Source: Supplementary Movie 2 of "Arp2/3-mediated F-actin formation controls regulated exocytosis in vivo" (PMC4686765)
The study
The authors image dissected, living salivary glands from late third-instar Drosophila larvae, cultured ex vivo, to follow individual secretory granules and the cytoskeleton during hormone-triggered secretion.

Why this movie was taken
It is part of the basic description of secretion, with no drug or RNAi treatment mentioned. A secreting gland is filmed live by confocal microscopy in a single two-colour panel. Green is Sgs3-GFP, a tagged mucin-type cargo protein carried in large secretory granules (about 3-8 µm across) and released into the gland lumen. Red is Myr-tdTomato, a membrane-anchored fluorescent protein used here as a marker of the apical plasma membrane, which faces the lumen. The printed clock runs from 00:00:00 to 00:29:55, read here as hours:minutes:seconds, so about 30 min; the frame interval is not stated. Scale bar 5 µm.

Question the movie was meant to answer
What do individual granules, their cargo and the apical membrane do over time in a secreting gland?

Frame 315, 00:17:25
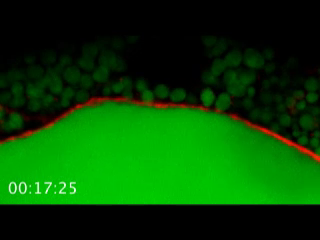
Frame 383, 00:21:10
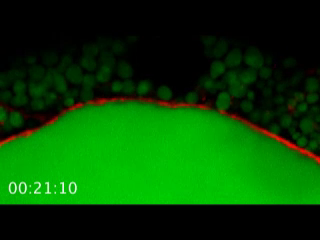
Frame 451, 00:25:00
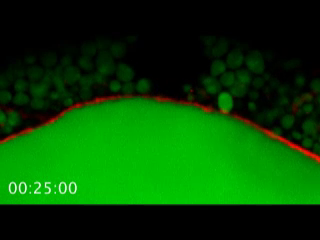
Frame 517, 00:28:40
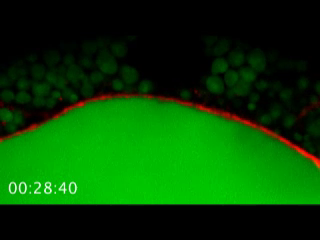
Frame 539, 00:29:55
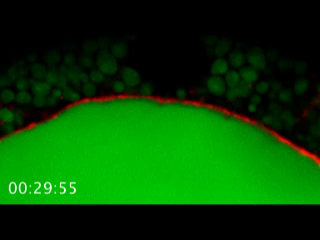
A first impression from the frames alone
A granule switches to its bright state, holds its cargo without swelling for about 4.5 minutes, then swells within seconds and empties. Seen: Sgs3-GFP rises slowly by about 21:35. The granule stays bright and oval through 25:35, is round and about a third wider by 26:25, and leaves only a trace at 27:15. Most other granules brighten, swell and empty in one to two minutes. Inference: the brightening (probably pH or ion exchange through a first opening), the swelling (bulk fluid or membrane entry) and the expulsion can be uncoupled. A narrow or resealed pore that later dilates would explain it, as would delayed contractile coat assembly. Repeated swelling and detachment before a productive fusion has been reported in these glands [PMC10501449]. Brightening without swelling is the part that stands out here.

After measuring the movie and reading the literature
A granule brightens, waits minutes, then swells
In a fly salivary gland, one of nine measured cargo granules lit up at the cell's outlet membrane but kept its size for almost five minutes, then swelled within about five seconds and emptied on the usual schedule, so lighting up and swelling can come apart; why is untested.

The cause of this event is untested: the movie has no lumen dye, pH-insensitive tag, 3D data or actin marker, and none of the files opened supplies them for this granule. What is seen is timing, in 1 of 9 measured granules.

Glue granules here normally fuse in one quick sequence: stored Sgs3-GFP brightens, the granule swells and rounds up, and about a minute later it is empty. In the eight other clear events that I measured, half-swelling followed half-brightening by 0-17 s and emptying followed swelling by 43-93 s. These were hand-selected; one event without a clean baseline and several faint detections were left out.

The flagged granule lay dim against the apical membrane. From about frame 384 it rose from 73 to 140 over about 25 s. For the next 260 s its outline barely changed: width 13.9-14.4 px against 13.8 px before, volume proxy never more than 12% up. In a single acquisition step, frames 471-472, it widened by 30%, about doubled in estimated volume and became brighter. It was empty 50 s later, a normal interval. Surrounding granules and lumen showed no matching step.

My best reading, inferred, is a restricted or resealed connection that let protons or small ions exchange, then a full opening that allowed swelling and started expulsion. The paper's 57-s delay from dextran entry to actin fits the time from swelling, not from brightening. Evidence against being firmer: a docked granule that lost its acidity without fusing would look the same; no pore or membrane gap is visible at either step; and the plateau's brightness ratio, about 1.9, is within the other granules' peaks of 1.88-2.44, so I cannot claim that neutralisation was only half done. The later doubling of total signal may reflect hydration. A delayed contractile coat alone is unlikely, since swelling, which precedes the coat, was itself late.

In Supplementary Movie 3 one granule brightened in a step, held its size about 500 s without its own actin shell, then dimmed in a step, gained actin and shrank. It brightened only 1.3-fold, had an unclear earlier size change and did not clearly swell, so it is suggestive only.

The source paper does not report this. It defines fusion by the GFP change and plots prompt expansion and shrinkage in 15 controls; Fig. 1c shows an ordinary granule. The nearest paper that I opened, PMC10501449, scores fusion by swelling and reports kiss-and-run before productive fusion, and stalled vesicles that recruit actin. A bright, unswollen hold was not in the passages read. Restricted pores are known elsewhere (abstracts), so I call this a new case of a known kind.

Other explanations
1. Loss of acidity while docked without any fusion, then one ordinary fusion at frame 472: fits slow brightening, no swelling and normal later timing equally well; these data cannot separate it from a narrow pore. About 0.3.
2. Fusion with an out-of-plane granule at 471-472 causing the volume step: in-plane neighbours persist, volume gains of 1.5-2.5x are normal here, and the paper saw no compound fusion in untreated glands; single plane, so not excluded. About 0.08.
3. Already swollen out of plane, or focus drift: outline steady for 260 s, brightness and shape step together, surroundings stable. About 0.06.
4. Pore fully open throughout with only the actomyosin coat delayed: swelling normally precedes the coat but was itself delayed. About 0.06.

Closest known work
PMC10501449 (opened by keyword passages; figures and videos not seen) is nearest: same gland and cargo; wild type 67% crumpling, 23% kiss-and-run, 6% full collapse, 4% stalling; repeated fusion of one vesicle without actomyosin or release before a productive one. Same: an unproductive first event, then a productive one minutes later. Different: it scores fusion by swelling, and its stalled vesicles recruit actin. Left as new: a bright but unswollen hold of minutes before normal swelling and emptying, in 1 of 9 granules.
PMC10038153 (opened by keyword): 10-kDa dextran enters 54 +/- 44 s before actin in wild type; no uncoupling in the passages read.
PMC4686765 (source, opened): see above.
PMC9813115 (abstract only): loss of Rab26 speeds granule acidification; glue granules acidify on maturation.
PMC3843139, PMC6557626 (abstracts only): restricted or regulated fusion pores in other cells, so the general kind is known.

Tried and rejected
Focus or gain jump: surroundings stable. Spliced frames: only regular near-repeats. 'Long lags are common': 8 of 8 other measured granules show 0-17 s. Neighbour swallowed in-plane: neighbours persist. The first tracker jumped to other granules before frame 385; earlier values come from the ray tracker. Automatic scan of Movie 3 also fired on whole-frame shifts near frames 173-176, so it was not used as a count. My first claim that the plateau is a half-completed neutralisation was weakened because its brightness ratio is normal. LatA and Arp3 movies gave no count.

